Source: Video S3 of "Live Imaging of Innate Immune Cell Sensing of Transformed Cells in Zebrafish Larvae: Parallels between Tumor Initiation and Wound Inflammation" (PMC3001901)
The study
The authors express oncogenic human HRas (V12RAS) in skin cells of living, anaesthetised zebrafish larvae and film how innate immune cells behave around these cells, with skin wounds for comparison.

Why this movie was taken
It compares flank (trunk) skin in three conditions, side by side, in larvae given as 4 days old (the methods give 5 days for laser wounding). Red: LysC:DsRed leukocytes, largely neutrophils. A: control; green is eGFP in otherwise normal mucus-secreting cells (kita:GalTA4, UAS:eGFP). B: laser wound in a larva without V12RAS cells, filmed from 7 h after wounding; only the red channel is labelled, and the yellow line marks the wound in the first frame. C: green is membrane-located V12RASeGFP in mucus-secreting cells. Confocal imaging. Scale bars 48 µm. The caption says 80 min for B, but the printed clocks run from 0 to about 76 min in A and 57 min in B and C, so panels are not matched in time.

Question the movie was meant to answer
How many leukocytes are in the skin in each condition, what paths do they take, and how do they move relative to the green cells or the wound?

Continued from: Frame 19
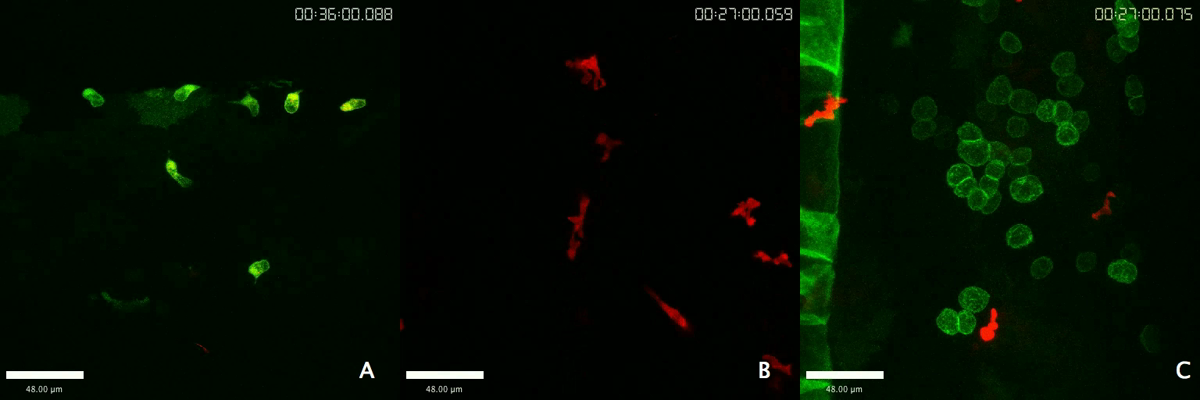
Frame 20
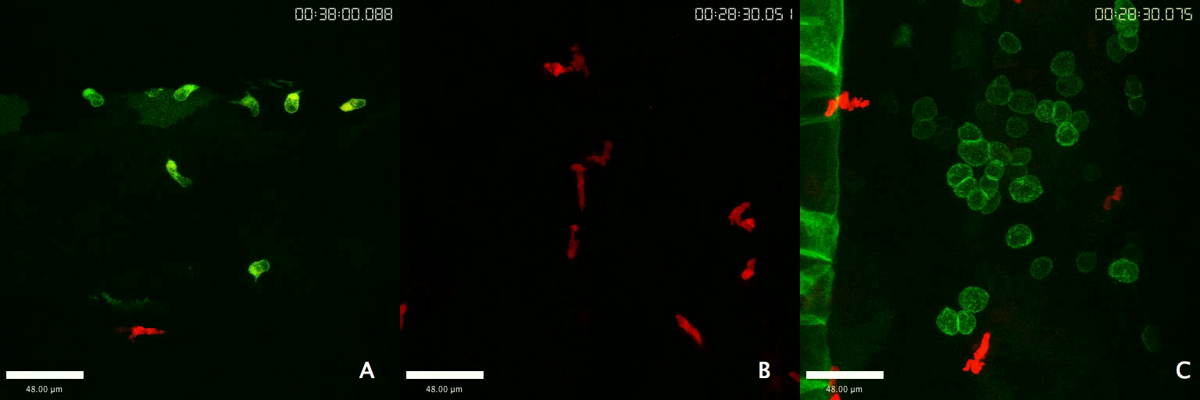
The leukocyte lingering at the small V12RAS cluster now leaves it. It moves about 19 µm away in 90 s and stretches to about 30 µm, with its narrow end still pointing back toward the cluster, probably its rear. The gap to the nearest V12RAS cell roughly doubles, from about 3 to 6–7 µm, and the cluster stays whole, so another visit ends without engulfment. The leukocyte over the deeper tissue shifts about 15 µm across that tissue's border, toward the V12RAS side, while the dim one drifts about 8 µm back toward the margin.

At the wound, the bright and dim overlapping leukocytes pull apart but still touch. The long cell below them resolves into two, so it was probably a touching pair. The cell that darted away contracts from about 37 to 26 µm, its rear advancing roughly twice as far as its front, as in neutrophil crawling.

In the control, a leukocyte reappears about 39 µm from the wisp, probably the same cell resurfacing, and touches no eGFP cell.

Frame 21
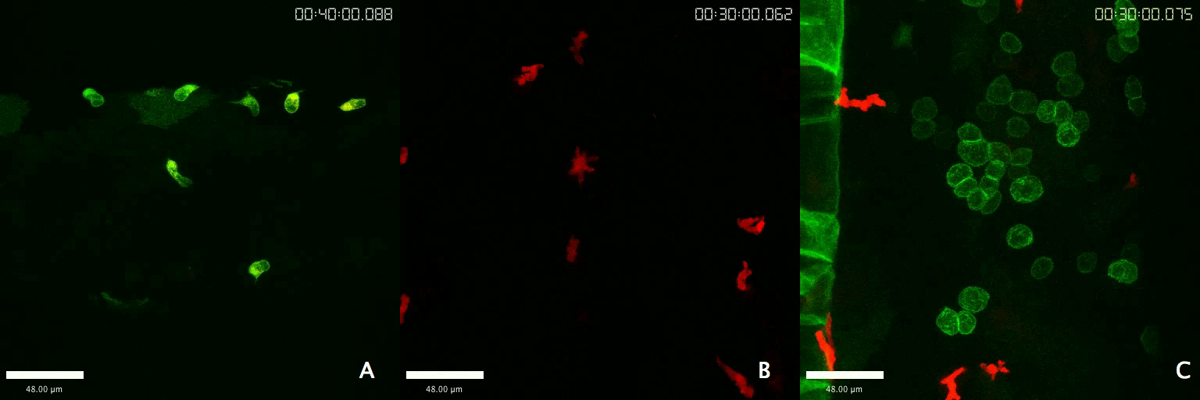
The leukocyte that left the small V12RAS cluster is replaced by two separate cells, both about 20 µm from the cluster. A bright, forked one lies at the field's edge and a dimmer one with several arms sits about 25 µm away. The missing partner, which I thought had dropped deeper, may instead have stayed stacked on its neighbour, though a fresh arrival from below is possible. The cluster remains whole, so departure again follows contact without engulfment. Traffic continues elsewhere: a forked leukocyte, or two side by side, stretches about 30 µm in from the margin along the deeper tissue, and another stretches out from that tissue onto the V12RAS side.

At the wound, the bright and dim cells separate fully, to about 35 µm apart. The upper cell of the pair that split meets the dim cell above it in one star-shaped outline, probably two stacked cells, while the lower cell of that pair stays where it was. An outlying cell probably ran about 45 µm toward the edge as another appeared opposite.

In the control, the leukocyte disappears again, another short visit.

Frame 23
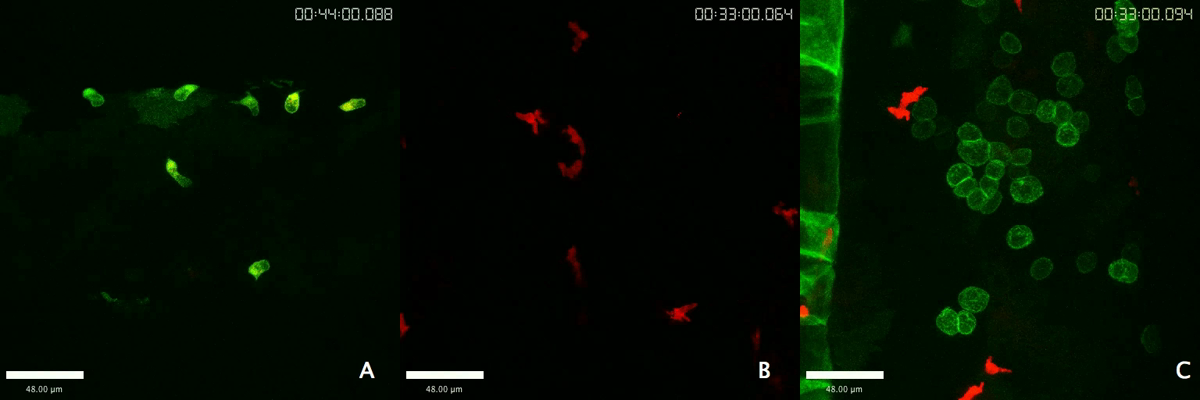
A leukocyte in the V12RAS larva now leaves the deeper tissue and crawls almost straight to the nearest V12RAS pair. It first stretches to about 38 µm with its tip a few micrometres short. Then its rear releases, and it bunches up, forked, against the upper cell of the pair. It shifts about 30 µm in 3 min, the clearest direct approach so far and suggestive of a cue, though one track cannot exclude chance. The touched cell stays whole. The forked leukocyte along the deeper tissue proves to be two: one climbs that tissue, dimly, probably beneath its labelled cells, while the other slips out at the margin. Neither leukocyte that left the small cluster returns.

At the wound, the star-shaped outline separates into two curved leukocytes, confirming stacked cells. A bright neighbour turns toward them, and an outlying cell runs about 45 µm inward, while cells thin out at the margins.

In the control, no distinct leukocyte is present.

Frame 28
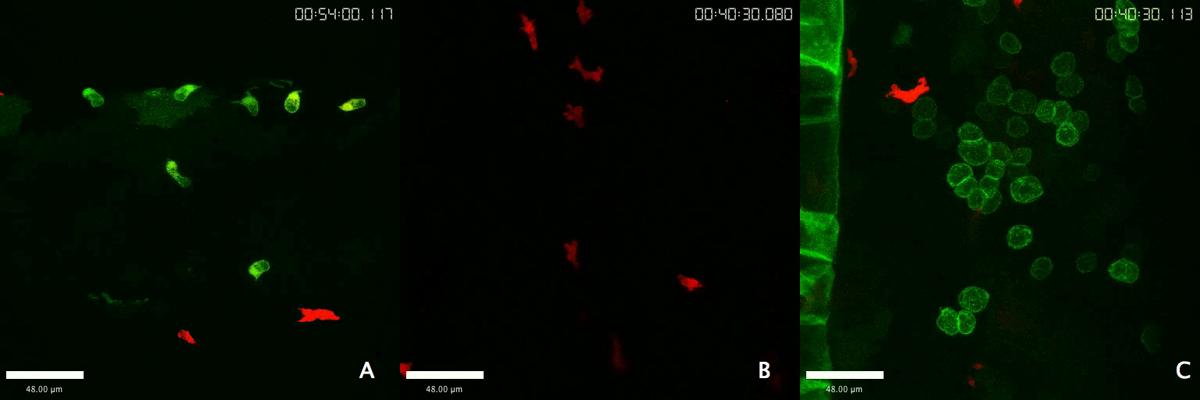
Leukocytes in the V12RAS larva now show two behaviours: prolonged stay and survey. The one that reached the V12RAS pair remains beside it for 7.5 min, shifting only about 6 µm while its arms keep reshaping. The upper cell stays whole, so retention or inspection fits better than engulfment. A second, perhaps one that left earlier, crawls inward from beyond the small cluster at 15–20 µm/min, briefly abuts it, then heads for the larger group, where only a faint wisp remains, probably as it sinks deeper. A third climbs the deeper tissue and emerges at its border, supporting passage beneath those cells.

At the wound, the bright leukocyte joins the two curved ones in a touching chain, then all separate within minutes, with two moving farther up the flank. An outlying cell comes about 40 µm inward, then loops back, while another stays nearly still, so patrol continues without steady convergence.

In the control, two distinct leukocytes appear near the end, with a sliver of another at the margin. Baseline traffic is therefore uneven, but none touches an eGFP cell.

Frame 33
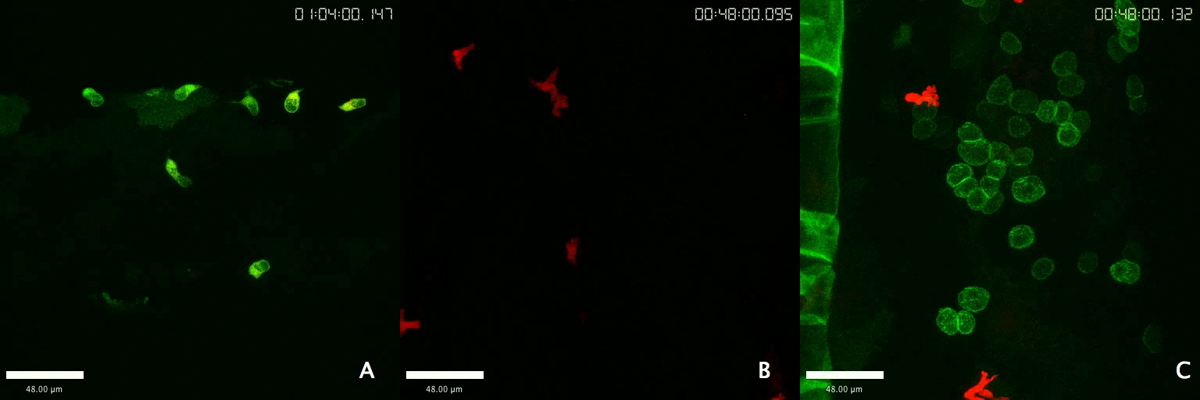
The clearest contrast now is between transit and retention. In the control, one leukocyte runs almost straight through the skin at a steady 20 µm/min or so for three 2-min steps. It passes about 19 µm from an eGFP cell without turning, then shrinks and dims as if going deeper. Two minutes later only a faint sliver lies at the margin ahead of its path, so it probably left the field below the skin, although that step would need over 35 µm/min and a different cell is possible. The second control leukocyte had already gone.

In the V12RAS larva, the leukocyte beside the pair backs off about 10 µm, re-forms its lobes, then returns about 13 µm in 90 s and ends across the upper cell's top edge. Release and return to one cell favours a local cue, though retention by surrounding tissue is possible. Mixed signal at the contact may be overlap in depth; the visible outline gives no proof of engulfment. Other leukocytes surface only briefly among V12RAS cells, and a branched one enters below the small cluster.

At the wound, leukocytes fall from about eight to five. One runs out at about 16 µm/min and another disappears after looping, while two slowly draw together until they touch and a third stays nearly still. This fits dispersal, although depth and field limits also affect the count.

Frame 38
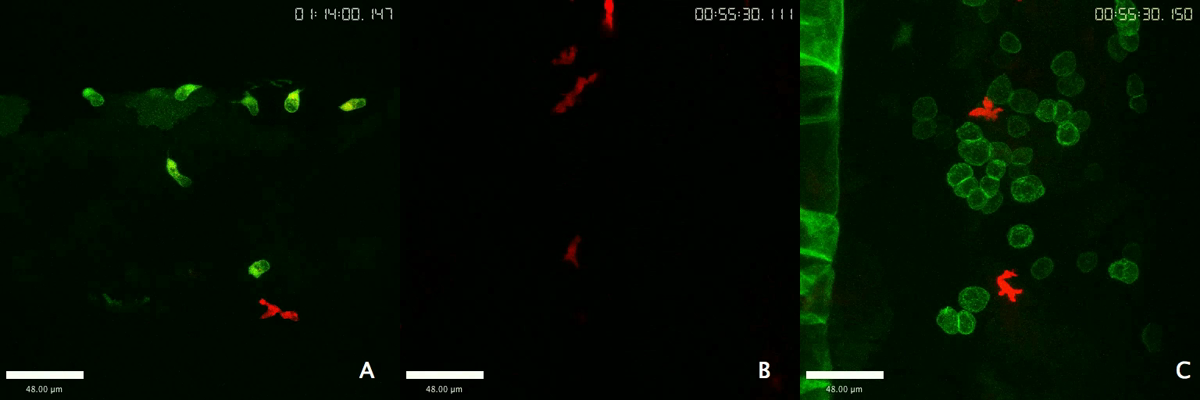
The long stay in the V12RAS larva ends as the leukocyte leaves the pair after roughly 20 min, so retention there was temporary. It first creeps across the upper cell at 4–6 µm/min, comes out on the far side still in apparent contact, then stretches toward the top of the larger V12RAS group and shifts about 18 µm in the last 90 s. Both cells of the pair keep whole outlines, so the earlier mixed signal was probably overlap, not engulfment. The entering branched leukocyte crawls about 65 µm in 7.5 min, slides along the small cluster in apparent contact, then continues past it. Serial visits fit inspection of successive V12RAS cells, though in skin this rich in V12RAS cells chance encounters would look similar.

At the wound, the two touching leukocytes merge for several minutes, then separate, one stretching to about 35 µm. Two cells leave the field and a bright one enters, so dispersal is not one-way, but none now lies within the former outline; the paused cell beyond its far end only reshapes.

In the control, a leukocyte appears, vanishes, and reappears about 67 µm away, probably one cell changing depth, again without touching an eGFP cell.

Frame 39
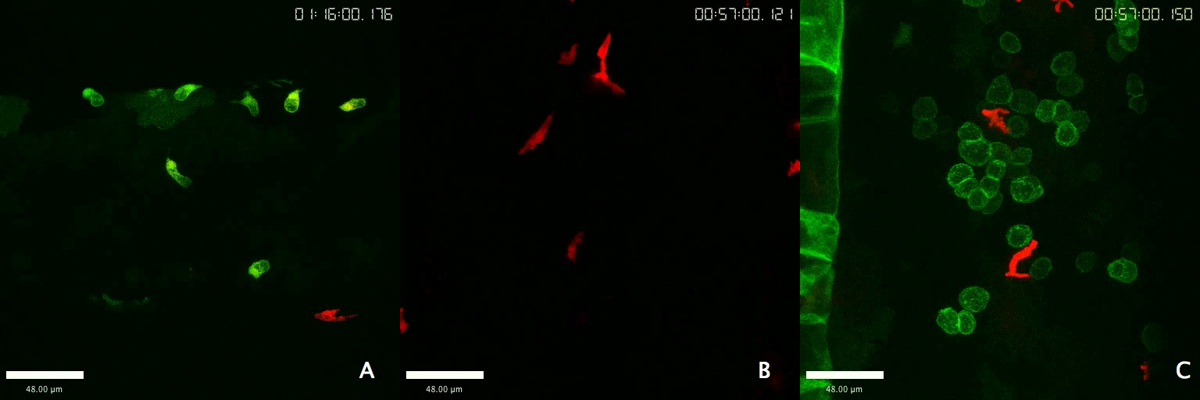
The V12RAS larva's leukocytes now appear to touch several V12RAS cells in turn. The lower one moves about 18 µm in 90 s and stretches between two V12RAS cells, its tip abutting the isolated cell visited earlier and a thin side arm reaching a dimmer neighbour. The upper one shifts less than 10 µm but extends a ragged arm to another V12RAS cell. Every target keeps a whole outline, so this again fits probing better than engulfment. A local cue remains possible, but V12RAS cells are so numerous here that a wandering leukocyte would meet them often, and contact in depth is unproven.

In the control, the leukocyte runs about 34 µm in 2 min, away from the nearest eGFP cell. At about 17 µm/min, it is faster than either V12RAS-larva leukocyte in this step, roughly 12 and 5 µm/min, which fits transit through skin that offers little to stop for.

At the wound, the bright newcomer comes about 33 µm inward and looks waisted, so it may be two touching cells. A neighbour probably crawls a similar distance, leukocytes appear at the edges, and the paused cell barely moves. Late traffic therefore continues despite the earlier thinning.

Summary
Innate leukocytes, probably mostly neutrophils, patrol larval skin by crawling, turning and changing depth, and local conditions may alter how long they stay. In control skin none was distinct at first. A faint one reached the margin by 16 min, then zero to two crossed intermittently, often at 17–27 µm/min, without touching eGFP cells. At the wound, filming began 7 h after injury with leukocytes already gathered: about half lay in or within 25 µm of the outline in the first 10 min. They crossed it, met and separated repeatedly, but dispersed, so after 45 min hardly any were that close, while one stayed nearly still just beyond its far end. Newcomers kept arriving until 57 min. In the V12RAS larva, three leukocytes were present at the start and several came and went. Two converged on an isolated V12RAS cell at 21 min. Another left the deeper tissue and reached a V12RAS pair by 33 min, staying about 20 min. By 57 min leukocytes again abutted V12RAS cells, all of which kept whole outlines.

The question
The movie answers partly. Distinct leukocytes in view ran roughly zero to two in control, three to eleven at the wound (fewest near the end), and two to seven with V12RAS, including those over deeper tissue. Control leukocytes passed through, sometimes fairly straight (A, 54–62 min). Wound leukocytes looped, regrouped and drifted away from the injury (B, 0, 13:30, 30 and 54 min). V12RAS leukocytes wandered more slowly, typically 2–14 µm/min, approached, touched, left and revisited (C, 21, 24, 33, 40–48 and 57 min). About a third of their positions overlapped or abutted a V12RAS cell, no more than random placement in this crowded skin would give, so contacts alone do not show attraction; the straight approach and 20-min stay are the best hints of a cue. Other work reports hydrogen peroxide from such cells as a local chemoattractant and engulfment of their material (PMC7226149); neither is shown here. One field per condition, unmatched clocks and missed early wound recruitment mean that differences in number or speed cannot be generalised.

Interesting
1. Leukocytes repeatedly met, overlapped and parted, at the wound and beside V12RAS cells (C, 21–30 min). They may signal to one another, or share a cue or path. Overlap is clear; signalling is a guess. Blocking a relay signal such as LTB4 and comparing encounters with simulated random tracks would test it.

2. Leukocytes appeared and vanished away from the field's edges in control and V12RAS skin, and one seemed to pass beneath deeper tissue. They probably move between skin layers, so counts may miss some. I am fairly confident; deeper, faster stacks with labelled basement membrane would test it.

3. V12RAS cells were rounded, numerous and partly grouped, whereas control eGFP cells were sparse and often tapered. V12RAS may alter adhesion, shape or proliferation. The contrast is clear, its cause uncertain: no division was evident, and field or labelling could contribute. It also makes chance contact likelier with V12RAS. Earlier, longer lineage imaging with E-cadherin and cell-cycle reporters would help separate these.

